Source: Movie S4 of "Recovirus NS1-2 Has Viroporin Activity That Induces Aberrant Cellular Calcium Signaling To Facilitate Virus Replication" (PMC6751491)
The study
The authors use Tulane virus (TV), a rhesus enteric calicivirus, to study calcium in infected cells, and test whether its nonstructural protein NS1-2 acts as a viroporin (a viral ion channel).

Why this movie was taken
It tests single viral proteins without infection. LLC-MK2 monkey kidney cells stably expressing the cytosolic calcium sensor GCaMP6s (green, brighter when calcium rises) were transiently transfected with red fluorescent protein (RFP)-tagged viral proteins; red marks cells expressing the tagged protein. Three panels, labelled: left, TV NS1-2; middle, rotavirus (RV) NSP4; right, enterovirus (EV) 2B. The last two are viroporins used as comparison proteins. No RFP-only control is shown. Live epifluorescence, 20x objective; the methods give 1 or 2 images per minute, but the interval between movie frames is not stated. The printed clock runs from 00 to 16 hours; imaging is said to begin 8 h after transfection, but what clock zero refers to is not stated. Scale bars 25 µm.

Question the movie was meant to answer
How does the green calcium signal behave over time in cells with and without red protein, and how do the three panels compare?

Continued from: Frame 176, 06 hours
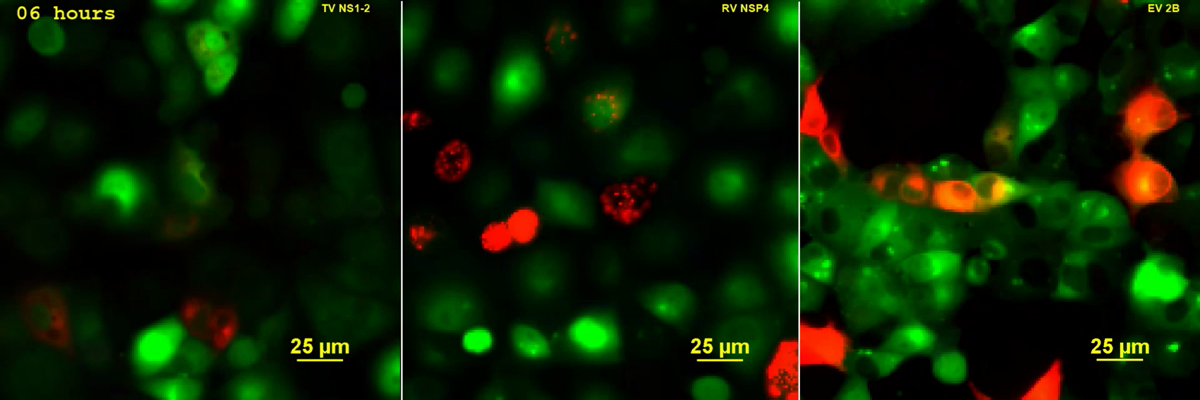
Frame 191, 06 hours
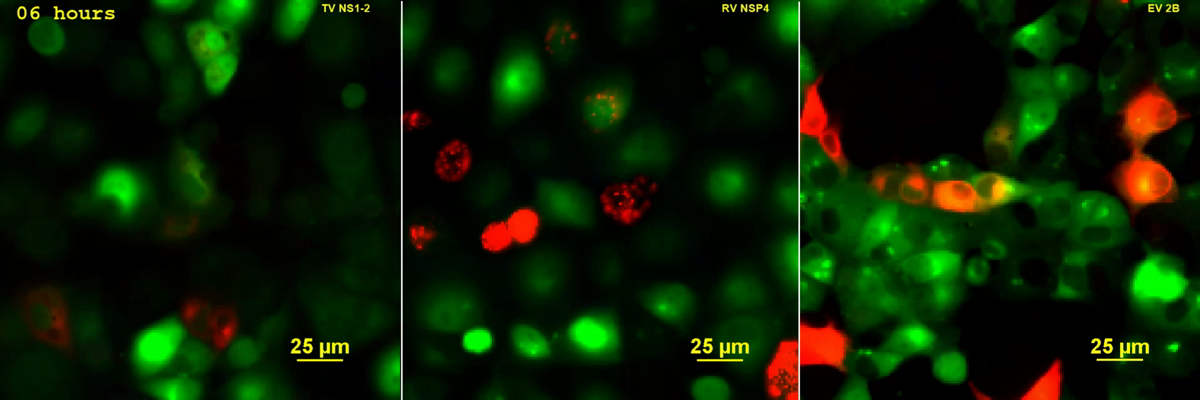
The cells still show no change in calcium, viral protein or shape in any of the three fields, so the movie is still holding the same recorded moment. Nothing can be added about how long a rise lasts or how well the pumps are coping.

The held view does add one caution about reading GCaMP6s. Several clump cells without visible 2B contain small, sharp bright spots against a dimmer cytoplasm. Free calcium spreads and is buffered within seconds, so it should not stay confined to such spots; they are more likely places where the sensor itself has gathered, or thick, rounded cell parts. Calcium is therefore better judged from changes across a whole cell's cytoplasm than from its brightest points, and by that measure no cell responds here.

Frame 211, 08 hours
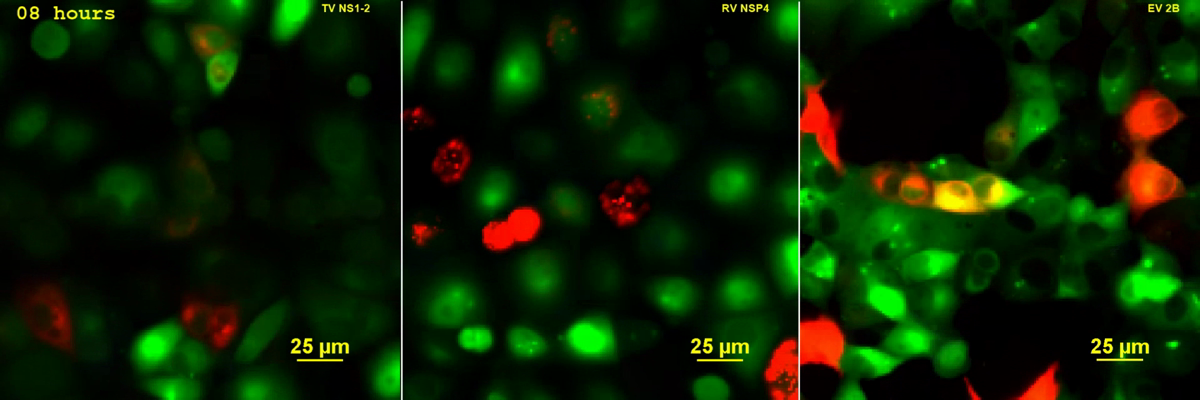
Several 2B cells are now cycling calcium repeatedly. The redder neighbour raises GCaMP6s, clears it, then flares harder and is still partly raised at the end. The modest-RFP cell peaks while the redder one is low, falls, then rises again, so the two do not share one signal. Each probably has its own cycle of leak or entry against working pumps. The lower RFP-filled cell also flares once and recovers.

NS1-2 now gives similar behaviour: the upper cell of the upper pair brightens almost to saturation twice and dims each time, exposing more NS1-2. The clearest NS1-2 cells at the bottom stay dim, and the RFP-negative crescent cell rises and clears again.

NSP4 cycles too. The ringed cell alternates between a dim state and one more than twice as bright in successive images, and a cell between the touching pair and the grainy cell flares, then shrinks and rounds as its first NSP4 appears. The coarsely grainy cells carried almost no sensor signal even before their NSP4 appeared, so their silence is uninformative.

An RFP-negative cell in the 2B clump flares twice and an NSP4-field one flares once, so repeated rises still do not require visible viral protein. Beside the RFP-filled pair, an RFP-negative cell divides in two.

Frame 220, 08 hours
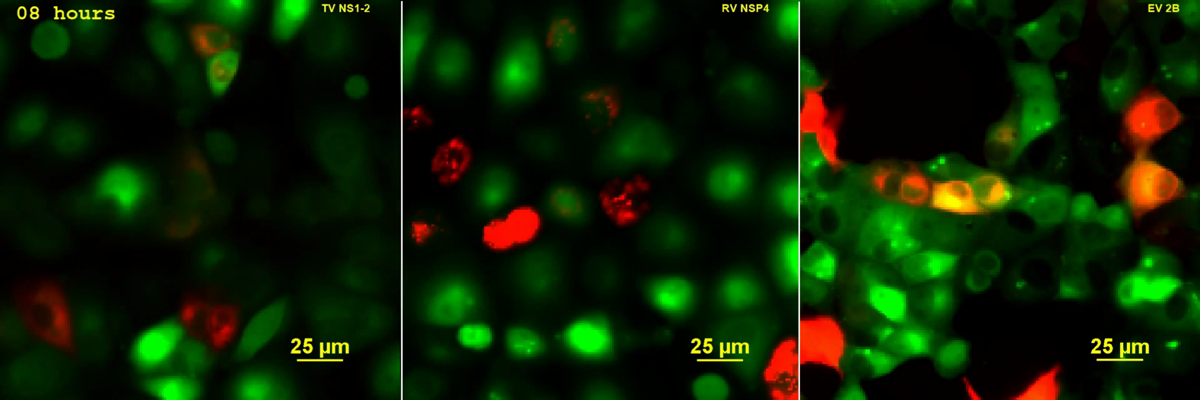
Calcium rises and clears again in different cells, and the sharpest rise belongs to a cell with no visible viral protein. In the NS1-2 field, the RFP-negative crescent cell, which had just cleared its calcium, more than doubles its GCaMP6s signal around its nucleus, while the lower right NS1-2 cell beside its bright neighbour stays dim. Spontaneous release thus still exceeds any response of the clearest NS1-2 cells.

Among 2B cells, the modest-RFP cell clears much of its latest rise and its redder neighbour loses some GCaMP6s signal. The lower RFP-filled cell meanwhile raises calcium again, with more signal in the cytoplasm than over the nucleus. Heavily expressing cells therefore still cycle, as expected if recurrent leak or entry works against functioning pumps. An RFP-negative clump cell brightens too.

The ringed NSP4 cell drops back to its dim state, exposing its grains, so its fluctuation continues, and the touching pair presses together more closely without a calcium rise. An RFP-negative cell in the lower part of that field brightens.

A single new image, about 20 minutes after the last, carries all these changes.

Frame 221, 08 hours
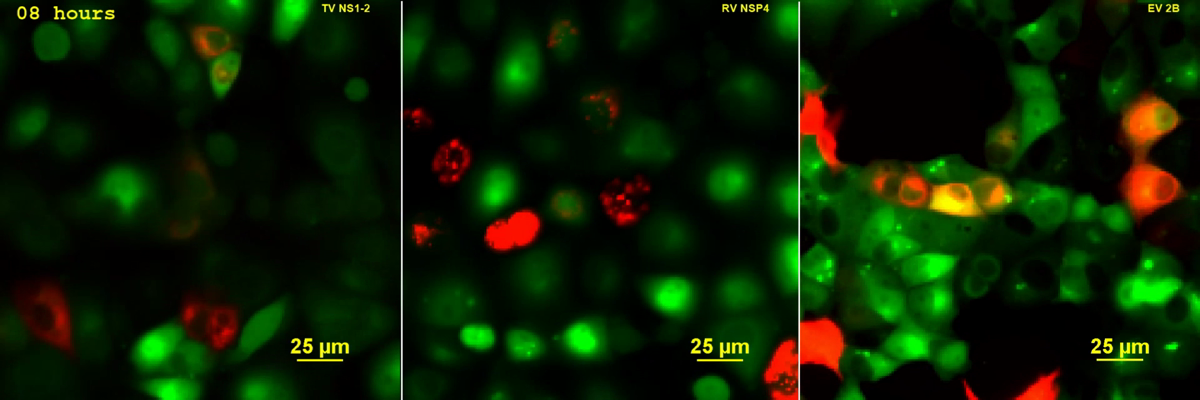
The RFP-filled 2B pair has now swapped calcium states. The lower cell clears the rise it had just made, leaving mostly RFP with its nucleus outlined, while the upper cell gains GCaMP6s through its body. Each cell probably runs its own cycle of leak or entry against working pumps, although a delayed signal between them cannot be excluded. In the row above the clump, the redder neighbour holds its strong rise, while the modest-RFP cell loses more GCaMP6s around its 2B patch.

RFP-negative cells are equally active: the clump's saturated cell clears most of its flare as two adjoining cells brighten, which could be spread between neighbours or separate release.

The grainy NSP4 cells and the touching pair show no rise, and the ringed cell stays in its dim state, whereas an RFP-negative cell just above that pair brightens and others dim. In the NS1-2 field, the crescent cell clears part of its flare, so that release was transient, and the clearest NS1-2 cells stay dim. Cycling has so far appeared in some cells of every panel, with and without visible viral protein, so it marks none of the three.

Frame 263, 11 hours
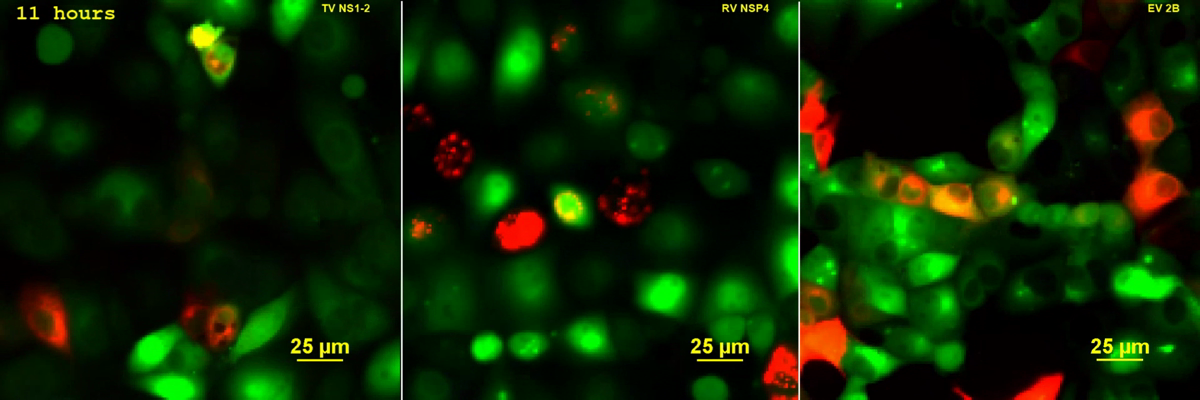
The clearest NSP4 response so far now appears in the small round cell between the touching pair and the coarsest grainy cell. Its NSP4, just visible before, more than doubles, and its calcium rises, falls and flares again until GCaMP6s fills the whole cell. This fits NSP4 leaking ER calcium and opening store-operated entry. The ringed cell keeps fluctuating more weakly, and the touching pair draws into one smooth oval.

NS1-2 cells also respond. The upper cell of the upper pair jumps from low to saturated GCaMP6s within about 40 minutes while blebbing, then collapses into a compact, intensely bright body. Calcium overload could be killing it, or a dying cell could be losing calcium control; shrinkage also concentrates both proteins. The lower right cell, long dim, raises calcium in one image around dark, vacuole-like gaps, and the lower left one triples its signal and keeps it. The elongated cell beside the lower right one flares repeatedly as a trace of NS1-2 appears.

The redder 2B cell clears, raises and clears calcium again. Above it, the faintly 2B-positive cell now flares first and its RFP-negative neighbour next, which argues for separate releases.

RFP-negative cells remain active: one above the NSP4 pair repeatedly rises and falls, another below flares twice, and two clump cells flare once. Rises are still not specific to viral protein.

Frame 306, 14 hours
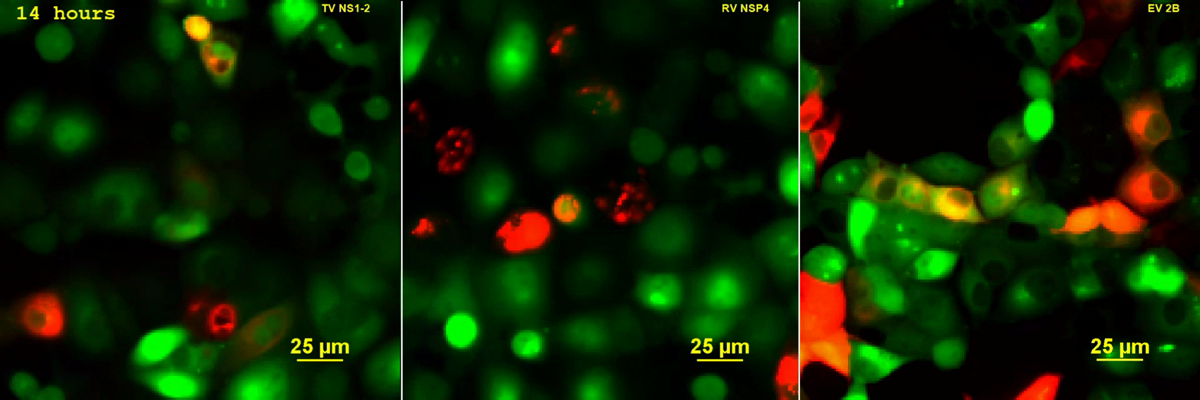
Calcium rises in several expressing cells are proving reversible and recurrent. The small round NSP4 cell clears its whole-body flare, then raises calcium again twice more as its NSP4 keeps increasing, so its pumps keep meeting renewed release or entry. The ringed NSP4 cell is now quieter.

2B cells keep cycling. The redder 2B cell in the row flares to near saturation, recovers, then rises again. At the clump's lower left, one cell fills with 2B until its nucleus is hidden without any calcium rise, while the 2B cell below flares once and clears. The two cells beside the RFP-filled pair, small and paired since a recent division, now accumulate 2B.

The vacuolated NS1-2 cell has lost its rise. Its elongated neighbour reveals faint NS1-2 as it dims, then flares and clears. A curved NS1-2 cell in the centre of the field flares twice, the second time nearly fourfold. The compact NS1-2 body stays bright for hours before losing some GCaMP6s signal, which makes mitosis unlikely and a dying cell more plausible.

RFP-negative cells respond as strongly: a wedge-shaped clump cell flares, clears and then stays saturated, and another above the row becomes saturated and also stays so. One elongated RFP-negative cell in the NS1-2 field rounds up and divides.

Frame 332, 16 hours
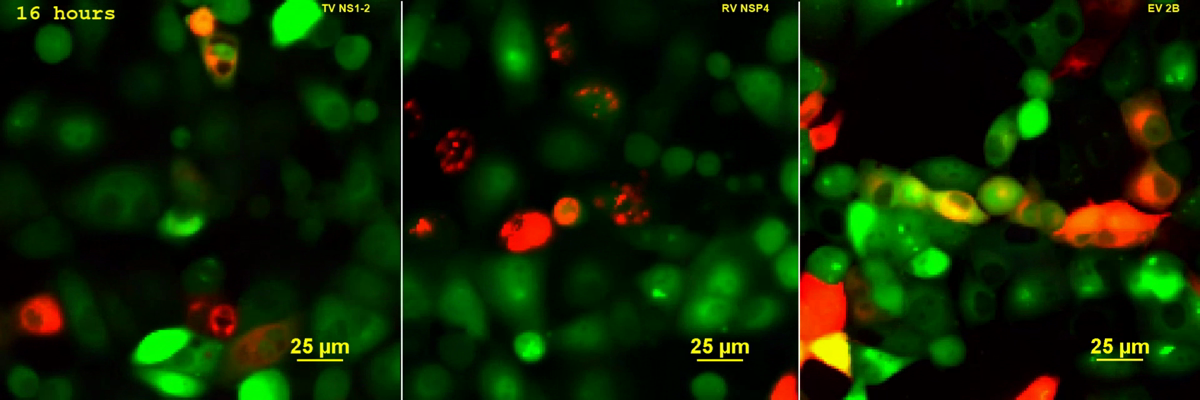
Calcium is still cycling in cells with and without viral protein. An RFP-negative cell above the compact NSP4 pair is high for about 40 minutes, clears, flares again and clears. The small round NSP4 cell next to that pair does much the same, at lower amplitude, low when its neighbour is low in the last images. The strongly grainy NSP4 cells show no rise, but they carry too little sensor signal to judge.

In the 2B field, the cell below the RFP-filled one at the clump's lower left raises calcium strongly after accumulating 2B and stays high, with one partial dip, to the end, as expected if leak or entry outpaces removal. A row cell beside the redder one also rises close to saturation and then partly clears. Yet the RFP-negative wedge cell and the one above the row stay saturated throughout, so lasting elevation is not peculiar to 2B.

The strongly NS1-2-positive cell at lower left doubles its GCaMP6s and then clears it. The curved NS1-2 cell in the centre flares about sevenfold, clears, and flares again, its largest rises so far, while the RFP-negative crescent cell beside it is now quiet. The compact body loses more GCaMP6s, still consistent with dying.

The rises in NS1-2 cells are mostly reversible. Active RFP-negative cells and no RFP-only control prevent attributing any of these rises to channel activity.

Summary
LLC-MK2 cells keep cytosolic calcium low by pumping it out or into the ER. Rises reported by GCaMP6s therefore reflect release or entry outpacing removal. Images are about 20 minutes apart (three per clock hour, one held for many frames at 06), so rises are sampled, not followed. At clock 00, cells without visible RFP already raised and cleared calcium. 2B already filled two cells; NSP4 became clear by about 02 hours and NS1-2 by about 03-05. From 01 to 08 hours, two neighbouring 2B cells repeatedly raised and cleared calcium, one staying high longer, and the RFP-filled pair also cycled. By 15-16 hours a lower-left 2B cell stayed high. NSP4 cells also responded: one of the touching pair rose briefly at 03, the ringed cell fluctuated until about 09, and a small round cell flared and cleared at least eight times from 07 to 16. NS1-2 cells gave isolated rises from 02 hours, one blebbed and collapsed into a bright, probably dying body at 10-11, and one flared four times from 13 to 16. Leaky stores plus entry, working against functioning pumps, would explain these cycles, but the movie shows neither the calcium source nor channel activity.

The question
The movie answers partly. Some cells in all three panels repeatedly raise calcium while expressing tagged protein, and all three proteins have silent expressers. Cells without visible RFP do the same: the crescent cell in the NS1-2 field flared at least eight times by 10 hours, one beside the NSP4 pair cycled to the end, and two in the 2B field stayed saturated from about 12-13 to 16. So neither repeated nor persistent rises are specific to viral protein. The most heavily grainy NSP4 cells barely showed sensor even before their NSP4 appeared, so their silence does not rank NSP4 lowest. In the study's infection movie (S3), mock-infected cells also flare, but much less than infected ones, so a raised rate would be the meaningful measure. Expression starts at different times, the 2B field is denser, 20-minute sampling misses brief spikes, and there is no RFP-only control. Ranking the proteins, or calling NS1-2 a viroporin, needs more than this movie.

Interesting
1. NSP4 changes from faint rings to coarse grains (02-16 hours). It may be gathering in remodelled ER or autophagy-related membranes; NSP4 is reported to co-localize with LC3 puncta (PMC4488716). The change is clear, its identity uncertain. The coarsest cells lack readable sensor, so grains and calcium cannot be compared in them. Test: ER and LC3 markers, in cells sorted for even sensor expression.

2. Recently divided cells switch on tagged protein. A cell beside the RFP-filled 2B pair divides around 07 hours and both small cells show 2B by 11-12; in the NS1-2 field an RFP-negative cell appears to divide around 04-05 and an elongated cell in its place shows NS1-2 after 10. In HeLa-type transfection work, plasmid enters the nucleus at the end of mitosis and RFP appears only afterwards (PMC8776997 reports RFP expression only after mitosis). This could explain the staggered expression, and means some RFP-negative cells may yet become expressers. Confidence moderate, from few cells. Test: track divisions and RFP onset, or block division.

3. An NS1-2 cell jumps to saturated calcium while blebbing, then stays compact from 11 hours; another shows dark, vacuole-like gaps and is small and ring-like by 16, and the compact cell's neighbour grows a large dark vacuole. NS1-2 may stress or kill cells, or overexpression alone may. Blebbing and compaction are clear, their cause uncertain. Test: RFP-only and mutant NS1-2 controls, death dyes, and BAPTA-AM.

